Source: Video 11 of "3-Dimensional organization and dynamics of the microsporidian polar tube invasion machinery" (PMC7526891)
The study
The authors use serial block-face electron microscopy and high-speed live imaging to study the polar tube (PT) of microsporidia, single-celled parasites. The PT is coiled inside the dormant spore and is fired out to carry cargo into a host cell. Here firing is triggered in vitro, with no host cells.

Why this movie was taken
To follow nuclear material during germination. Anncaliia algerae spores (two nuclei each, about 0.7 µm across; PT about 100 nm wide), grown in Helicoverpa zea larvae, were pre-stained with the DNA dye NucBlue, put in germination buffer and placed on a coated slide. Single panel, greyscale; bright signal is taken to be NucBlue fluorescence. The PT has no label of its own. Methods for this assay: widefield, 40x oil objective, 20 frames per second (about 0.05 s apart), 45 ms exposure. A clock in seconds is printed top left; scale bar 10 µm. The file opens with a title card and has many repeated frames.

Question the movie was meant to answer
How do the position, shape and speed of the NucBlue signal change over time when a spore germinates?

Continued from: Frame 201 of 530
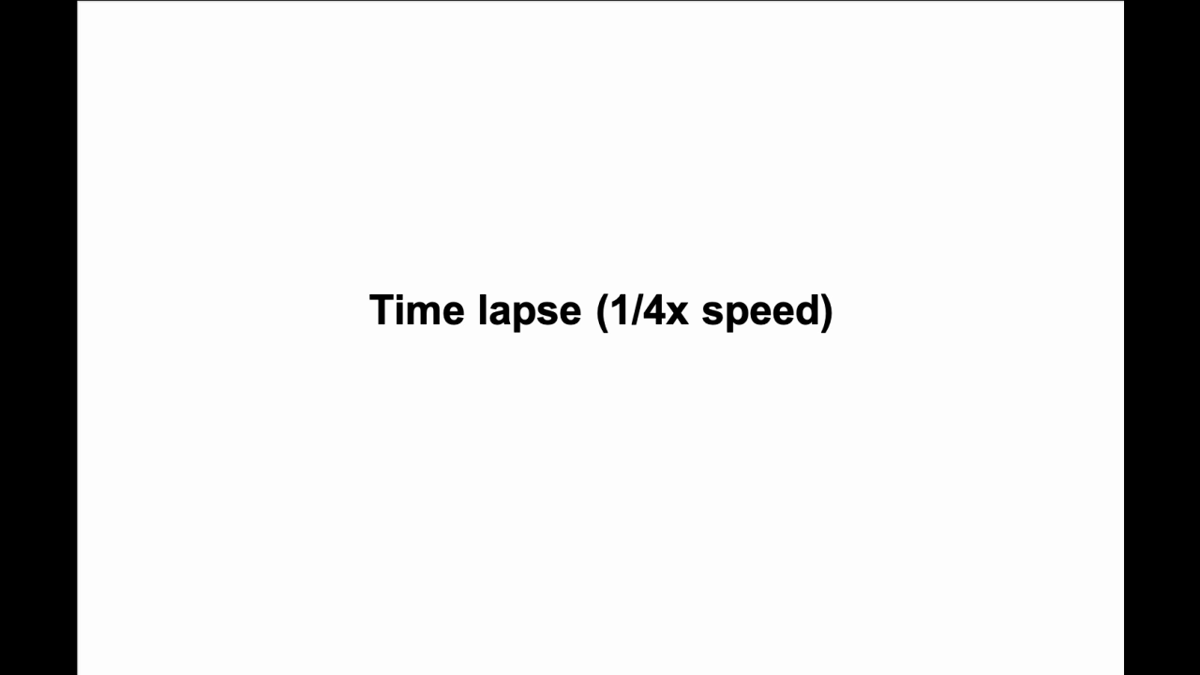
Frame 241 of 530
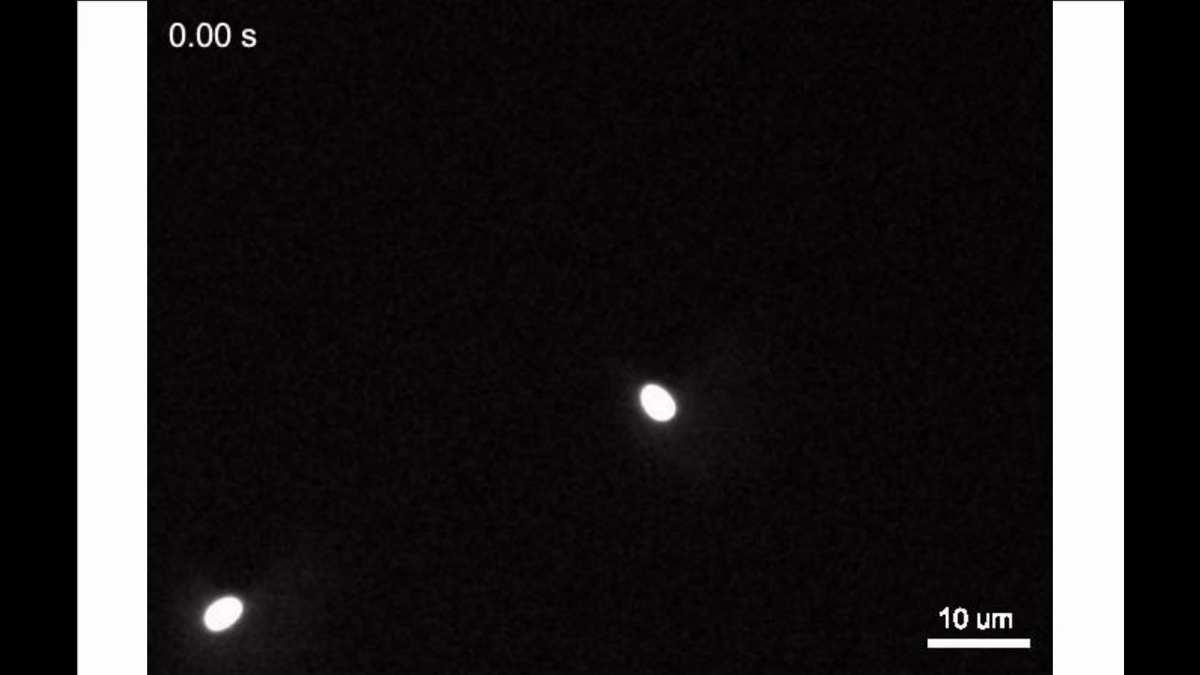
Both spores are again in the state in which the clip began because the movie has returned to the start of the same event, so no germination has reversed and no new spore has fired. The clock reads 0.00 s and the same two NucBlue-bright ovals lie in the same places and orientations, with no thread or spot in the buffer. This makes the replay I had called probable nearly certain, and what follows should not count as a second example.

The spore farther from the scale bar will show DNA outside its wall only 0.25 s later, so its pressure is presumably already high. Its unlabelled tube may well be extending already: in another movie of this study (S10 Video), which shows tube and DNA together, the tube emerges roughly 0.4 s before the DNA starts to leave the spore. Both ovals are saturated, but this spore has the stronger halo, by about 40%, and as its DNA left, that halo fell to the neighbour's level. The excess was therefore probably glare from its nuclear DNA, not leakage. The neighbour, which released no visible DNA by 2.35 s, may simply hold less dye or DNA, or may have discharged before the clip. With two spores, halo strength is no reliable sign of which is primed.

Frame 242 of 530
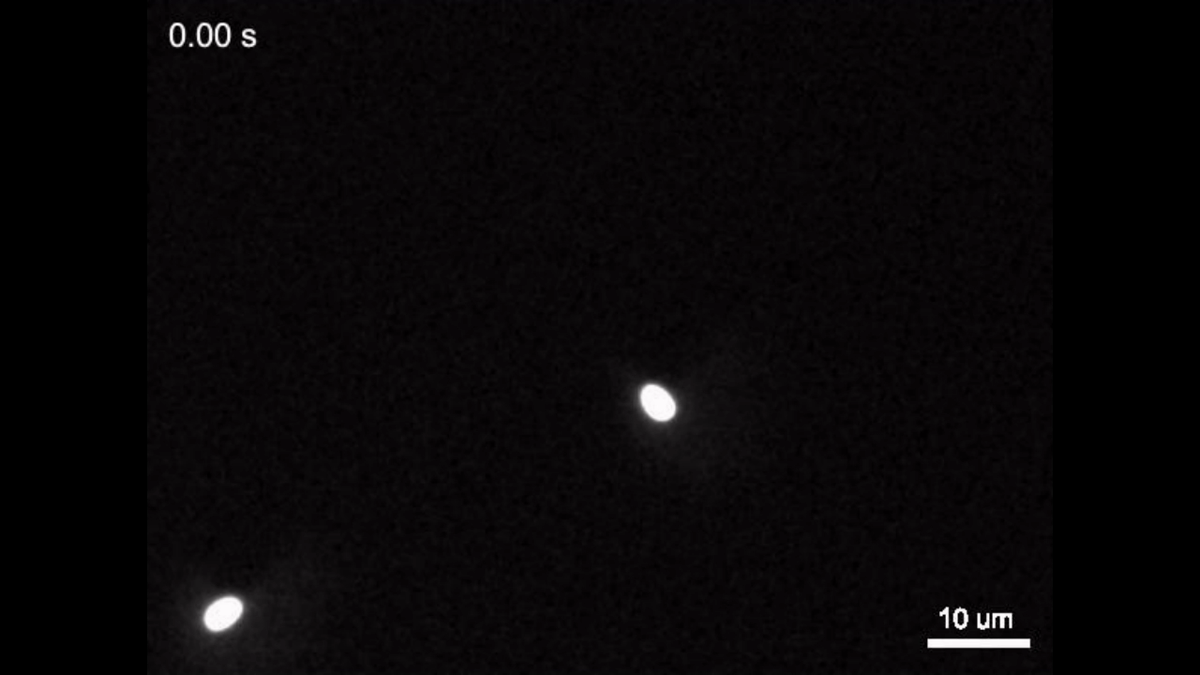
Neither spore has advanced toward germination here, because no biological time has passed: the clock still reads 0.00 s, and both NucBlue-bright ovals keep the same position, orientation and outline, with no DNA signal in the buffer. This is the same exposure held for slow playback, so it is not a second observation of a quiet spore. It says nothing new about water entry, internal pressure or an unlabelled tube beginning to emerge.

The repetition matters for what follows. At quarter speed, nuclear material can look motionless simply because one exposure is being shown again, so a real stall in the tube must be judged by NucBlue staying nearly in place while the clock advances. The slowing between 0.70 and 1.35 s meets that test, since it spans many clock steps.

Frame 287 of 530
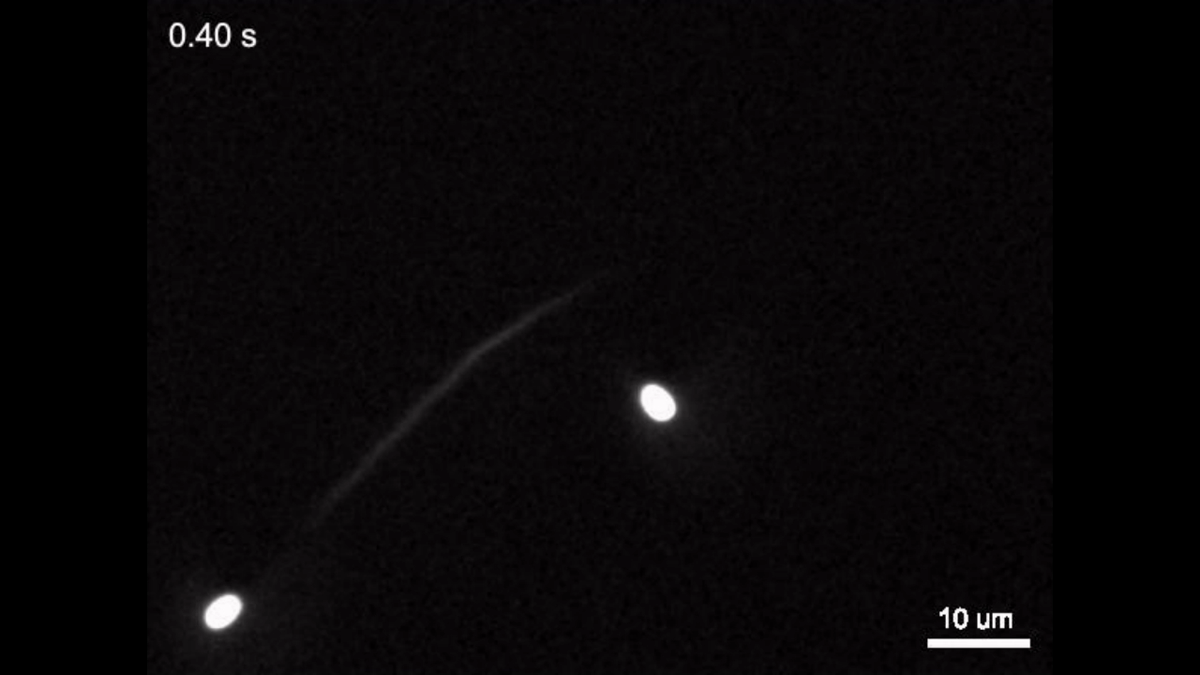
The spore farther from the scale bar is forcing its nuclear material out in one rapid pulse. No DNA is visible outside it through 0.20 s, a NucBlue thread spans about 10 µm from the pole at 0.25 s, and at 0.35 s it runs unbroken for about 32 µm. About a quarter of the final signal is outside at 0.25 s and nearly nine-tenths at 0.35 s. By 0.40 s the front is near 47 µm along its path and the rear has cleared the spore by about 10 µm. The whole mass therefore exits within roughly 0.1–0.2 s, both ends moving at some 200–300 µm/s, with no visible remnant left in the gap. The spore's own outline and halo shrink as the DNA leaves.

The streak spans nearly 40 µm, of which blur probably adds 11–13 µm; the rest suggests DNA stretched further than in the later 16–17 µm filament. It follows its earlier straight route, then bends, as expected if the unlabelled tube guides it. How far ahead the tube tip lies cannot be seen; in the movie that shows both (S10 Video), much of the tube is already out before the DNA leaves. The spore tilts by only a few degrees from about 0.10 s, possibly marking tube emergence before DNA appears.

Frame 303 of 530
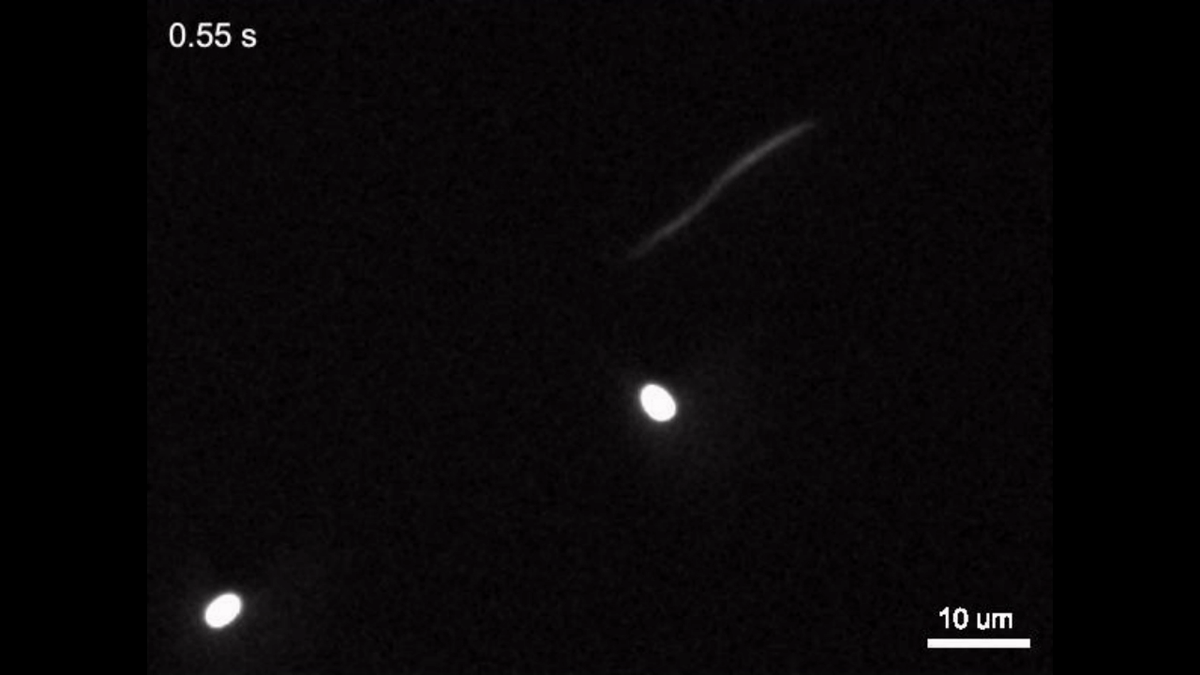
The nuclear material is braking and shortening at once, because its front slows before its rear. Between 0.40 and 0.55 s the leading end of the NucBlue thread drops from roughly 280 to below 100 µm/s, while the trailing end falls only from about 330 to 210 µm/s. The thread contracts from nearly 40 to about 23 µm and brightens while its total signal rises by less than a tenth, so the same DNA is being packed into less tube. Less motion blur accounts for part of the shortening, probably 4–8 µm, so some real recoil or packing is likely. The compaction is uneven: by 0.55 s the leading part is clearly brighter per length than the rest.

A front-first slowdown suggests growing resistance ahead, perhaps a closed or slowly everting tip, while flow still pushes from behind. Elastic retraction of stretched chromatin could add to this, and a general pressure drop remains possible.

Successive positions retrace the same gentle S-bend, so an essentially stationary, unlabelled tube probably guides the DNA. Neither spore moves appreciably, so the later recoil is not simultaneous with braking.

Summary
A microsporidian spore builds pressure behind a rigid wall and, in the accepted model, everts its coiled polar tube to carry infectious cargo into a host. Here two *A. algerae* spores begin with no DNA visible outside them, and only one fires. Its NucBlue signal emerges at 0.25 s, probably through the unlabelled tube, and clears the spore by 0.40 s as a thread nearly 40 µm long, including blur. The spore stays saturated but its halo dims as the DNA leaves. From 0.40 to 0.55 s the front brakes before the rear, and the thread shortens to about 23 µm. It then creeps at about 10 µm/s as a 16–17 µm filament from 0.70 to 1.35 s. At 1.45–1.50 s its front surges around a hook, and by 1.55 s the DNA has gathered about 85 µm from the spore in a straight line, apparently outside the tube. The fired spore starts to shift at 1.55 s and swings round by 1.65 s, while the DNA spot shows two lobes, then opens into a C that persists to 2.35 s. The neighbour releases no visible DNA. The quarter-speed sequence replays this event.

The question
The movie answers clearly for this one spore, but only partly for the process in general. The nuclear front travels about 85 µm along a gently bent path by 1.35–1.45 s, then about 14 µm more around the hook: fast (200–300 µm/s), nearly stalled, then fast again (near 270 µm/s at the front, at least as fast at the rear). Its shape goes from long thread to shorter filament to a compact, curled body about 2.5–3 µm across. Total signal stays nearly constant once outside, so brightness changes mainly report how tightly the same DNA is packed. Frames 113–182 show the whole sequence; frames 241–303 show exit and braking more slowly. Stretching is most secure during the stall, when blur is small. The movie cannot show the nuclei inside the saturated spore, resolve the two nuclei in transit, locate the tube tip or establish variation between spores.

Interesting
The cargo stalls for over half a second, then surges. The stall is certain and matches a pause reported about three-quarters of the way along the tube [PMC10381864]; its cause is not settled. In the label-free movie of this species (S3 Video), the tube stops growing about 0.6 s before cargo emerges, which favours late opening of the tip over late eversion, but a dip in driving force is also possible. Labelling the tube wall and DNA together, at higher frame rates, would test this.

The stretched filament has a brighter leading part and a dimmer trailing part, each with about half the signal. The step is secure and travels with the DNA; reading it as two nuclei in tandem is a guess. Separate nuclear-envelope or chromosome labels would decide.

The fired spore rotates and shifts about 3.5 µm in all as and just after the DNA gathers, while its neighbour stays still. The movement is clear; tension or untwisting in the tube is a guess, and local flow could contribute. In S3 Video the wavy tube straightens as cargo leaves, yet that spore stays put. Tracer beads and a labelled tube, with spores held firmly or loosely, would separate these.

The ejected DNA curls into a C instead of two round nuclei by 2.35 s. The shape is fairly secure, though defocus could contribute. It may wrap a DNA-free part of the sporoplasm, or the chromatin may recover slowly. Membrane and nuclear-envelope labels, three-dimensional imaging and longer recording would test this.

